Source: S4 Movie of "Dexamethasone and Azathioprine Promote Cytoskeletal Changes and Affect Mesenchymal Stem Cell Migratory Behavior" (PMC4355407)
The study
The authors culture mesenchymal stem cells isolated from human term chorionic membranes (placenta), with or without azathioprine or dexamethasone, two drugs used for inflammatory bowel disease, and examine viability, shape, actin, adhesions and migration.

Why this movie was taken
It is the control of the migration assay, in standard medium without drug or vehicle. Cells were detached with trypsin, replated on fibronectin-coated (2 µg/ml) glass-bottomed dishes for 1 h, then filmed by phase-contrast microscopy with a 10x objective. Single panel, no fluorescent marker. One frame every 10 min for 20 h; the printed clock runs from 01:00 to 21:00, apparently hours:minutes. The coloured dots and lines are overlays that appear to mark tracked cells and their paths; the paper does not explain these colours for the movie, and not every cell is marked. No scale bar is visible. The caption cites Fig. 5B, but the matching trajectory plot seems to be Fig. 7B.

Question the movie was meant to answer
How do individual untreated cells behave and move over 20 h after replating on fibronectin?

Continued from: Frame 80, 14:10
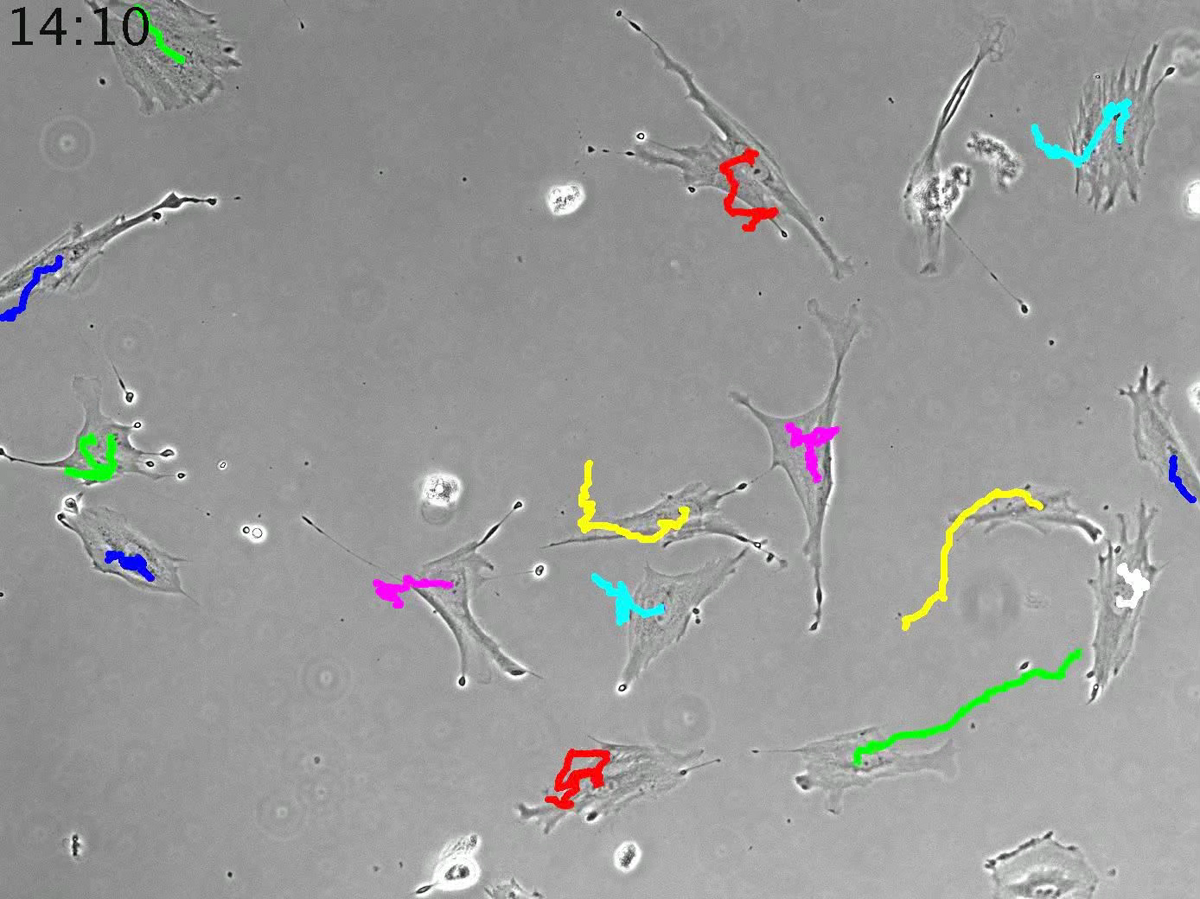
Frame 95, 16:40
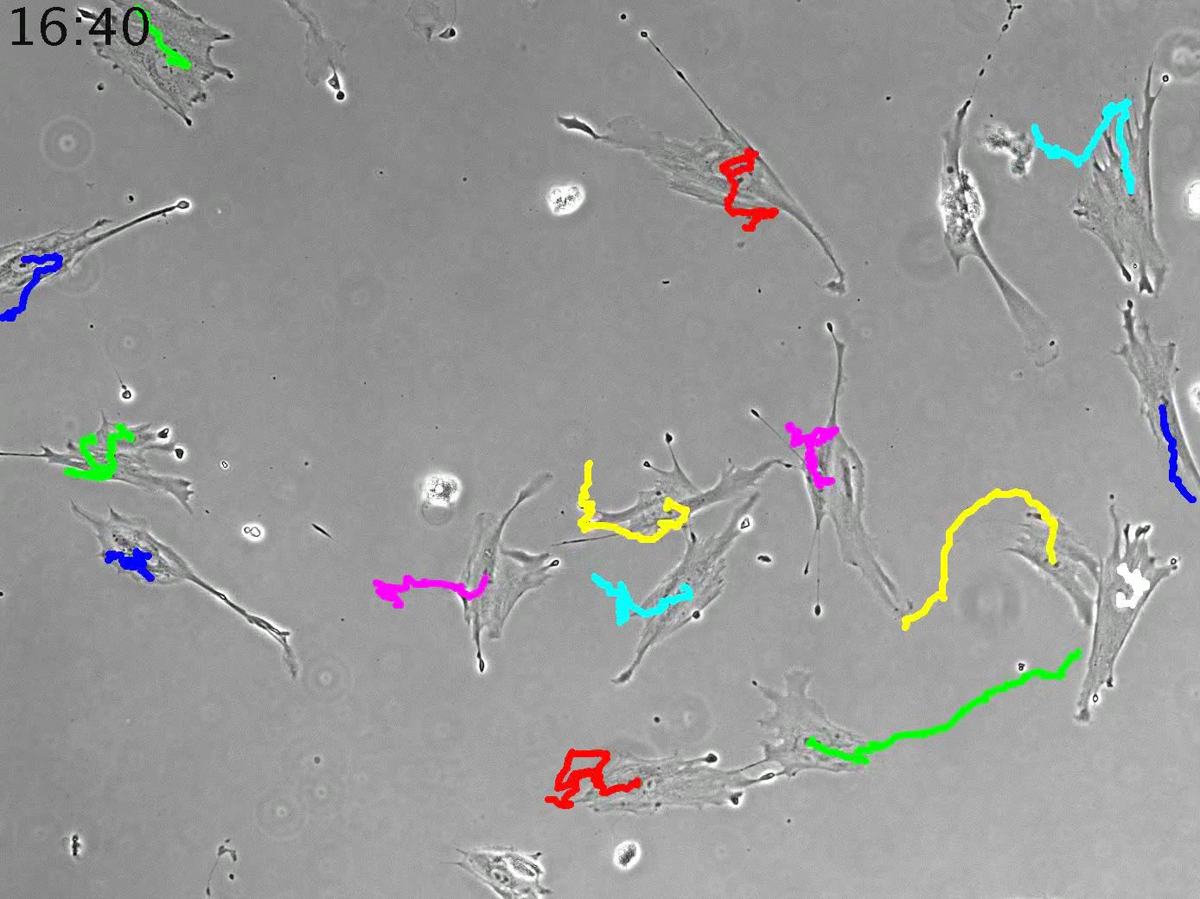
The cells are rebuilding contacts soon after losing them, so these encounters look reversible rather than repelling. The last thread of the old bridge parts by 14:40; the central spindle sends out a new arm after 15:20 and reaches the right-of-center cell again by about 16:00. The left spindle's body keeps moving toward the group. The lower-right traveler undercuts my repolarization idea: it withdraws its rear arm, reaches the star-shaped cell around 15:50 and spreads broadly against it, while that cell shifts toward it too. The late attacher turns along its neighbor's flank.

Protrusion still does not guarantee travel. The right-of-center cell opens a flank lamella that narrows into a long arm, and the flattened former phase-bright spindle grows a long process, yet both bodies barely move. The untracked, granule-laden cell at upper right re-expands a thin, bulb-tipped thread into a fan as its opposite arm beads away, so a surviving adhesion probably guided renewed actin growth.

The round cell below the star-shaped cell completes its division. It has cleaved into two phase-bright lobes at 14:20, both flatten by 14:50, and by 15:10 two cells lie side by side, each with its own nucleus. Rounding, splitting and respreading took about an hour.

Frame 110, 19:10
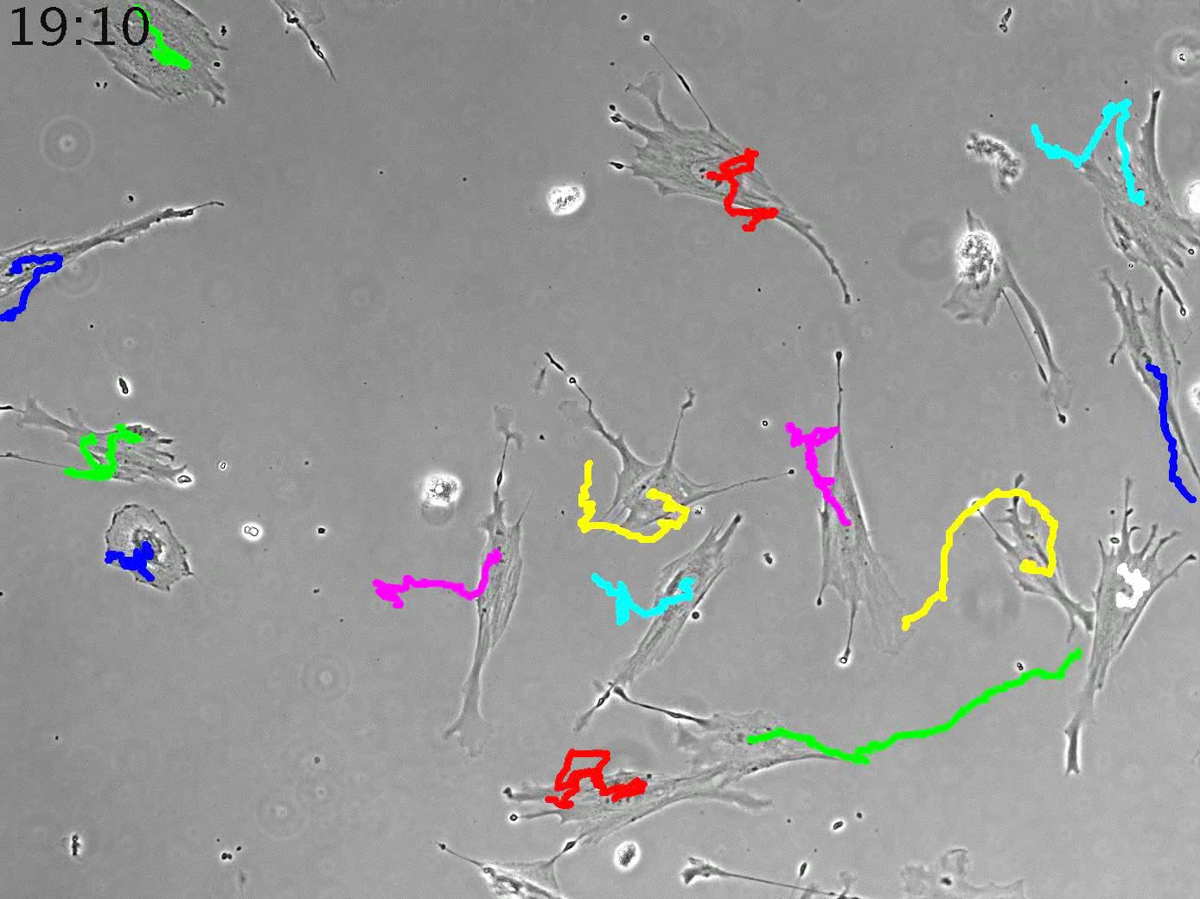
The cells are showing that protrusion and travel can be separated by a delay: the body follows once the opposite end lets go. The granule-laden cell keeps its far tip anchored while its process narrows to a taut thread. By about 18:00 its rear arm is gone, and the body slides forward and rounds up, consistent with contraction against one anchor. Fresh lamellae then open beneath it, and one grows out alongside the old thread by 19:10. The right-of-center cell's body now moves toward its long arm as the opposite arm thins, so I judged that arm unproductive too early.

Polarity remains reversible. The flattened former phase-bright spindle withdraws its process from 17:30 and becomes a ruffle-edged disc, still adherent. The central spindle's contact thins to a beaded thread by 17:30 and has parted by 18:30, as the cell shifts back and grows several arms. The late attacher reverses away from its neighbor, frees its tip by about 18:10 and touches the flank again by 18:50; contact may contribute, but it does not keep the cells apart. The lower-right traveler moves on along the star-shaped cell, and its new arm meets the compact central cell's tip around 18:30.

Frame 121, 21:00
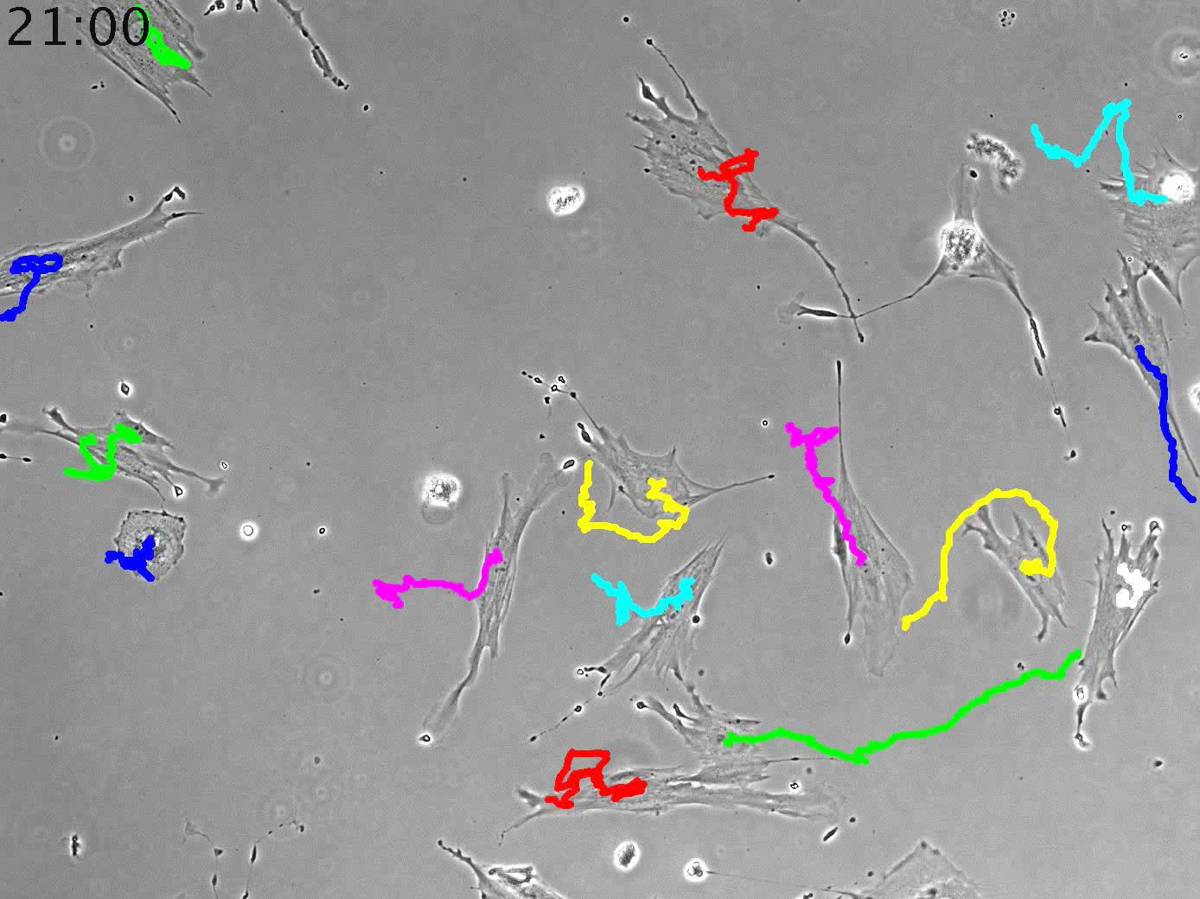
The cells end the film still rebuilding polarity, with no common direction. The granule-laden cell drives its new lamella sideways into a long arm, slips its tip past the upper central cell's tail around 20:20, and fans out beyond it. The fan then narrows to a dark spindle on a thread, while a third arm grows up to a loose debris clump and the old one beads apart. Its body shifts only slightly, probably because opposing anchors share the contractile load. The crossed tail does not retract, further evidence against obligatory contact repulsion.

Encounters still differ: fans of the left and central spindles meet around 20:50, and by 21:00 they have separated behind bulb-like tips, which does resemble contact-triggered retraction. The central spindle also withdraws an older arm, leaving beaded remnants.

Travel continues where one front dominates: the right-of-center cell's body follows its broad lamella, trailing a taut thread. The late attacher's tip has come free of its neighbor.

Thus, untreated cells stay adherent and protrusive, but most paths fold back; only a few, like the lower-right traveler's, carry far.

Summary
Chorionic mesenchymal stem cells rebuild adhesion on fibronectin, then convert competing protrusions into polarity and sometimes travel. In related cells, integrin adhesions, actin polymerization and myosin contraction drive this; phase contrast shows only the shape changes. At 01:00 the cells range from nearly round to many-armed. By 05:20 most have withdrawn losing arms and become angular or spindle-shaped, although several bodies have barely moved. One cell settles only at about 02:10, starts spreading near 04:10, is a small spindle by 06:30 and then migrates, so attachment is unsynchronized. Travel occurs when one front holds and the opposite end releases, as in the lower-right cell by 09:10. Elsewhere, fans collapse into bulbs or beaded threads, and some revive. Cells also meet: some withdraw, while others stay in contact, separate and touch again. The longest central bridge lasts from 10:50 to about 14:30, and a new one forms by 16:00. One cell rounds up after 13:40, divides at 14:20 and respreads as two cells. At 21:00 the cells remain mostly adherent, protrusive and without a shared direction.

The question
The movie answers partly: clearly for behavior, weakly for typical motility. Untreated cells spread unevenly, elongate, repeatedly replace their fronts and mostly move slowly along folded paths. In ten of twelve tracks examined, net displacement is less than half of the approximate path length; the exceptions are the lower-left cell, which crosses about a quarter of the field's width before leaving by 06:40, and the lower-right cell, which crosses about a third in 20 h. Frames 01:00 and 05:20 show spreading and polarization; 09:10 and 16:40 show travel, contacts and turning; 14:10 shows mitotic rounding; 21:00 shows the contrasting paths. Without a scale bar, speeds cannot be given in micrometers per hour. One field, unmarked cells, the loss of a fast cell and a track that stops when its cell divides limit averages, and drug effects cannot be judged here.

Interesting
1. Debris gathering. A clump settles beside the untracked upper-right cell at 03:10. The cell overlaps it by 09:10, packs it into a compact mass by 14:10 and carries it along by 19:10, while a second clump nearby, present since 01:00, remains largely unchanged. Gathering and carrying are clear; engulfment is not, since the granules could lie on top. Mouse bone marrow stromal cells can take up dying cells (PMC10349065). Labeled debris, confocal sections and phagocytosis inhibitors would test this.

2. Reusable protrusions. Collapsed, bulb-tipped arms sometimes fan out again, and a body can follow an arm hours later, as in the right-of-center cell between 16:40 and 21:00. Surviving adhesions may preserve a direction. The revival is clear, the mechanism a guess; paxillin and actin reporters with local thread cutting would test it.

3. Shed remnants. Withdrawing arms leave beads and fragments, clear at 05:20 and 21:00. These could be retraction-fiber debris or migrasome-like vesicles, which fibronectin promotes in rat kidney cells (PMC5674152); shedding is likely, their identity unknown. Tetraspanin labeling, electron microscopy and tracking of neighbors' uptake would distinguish these.

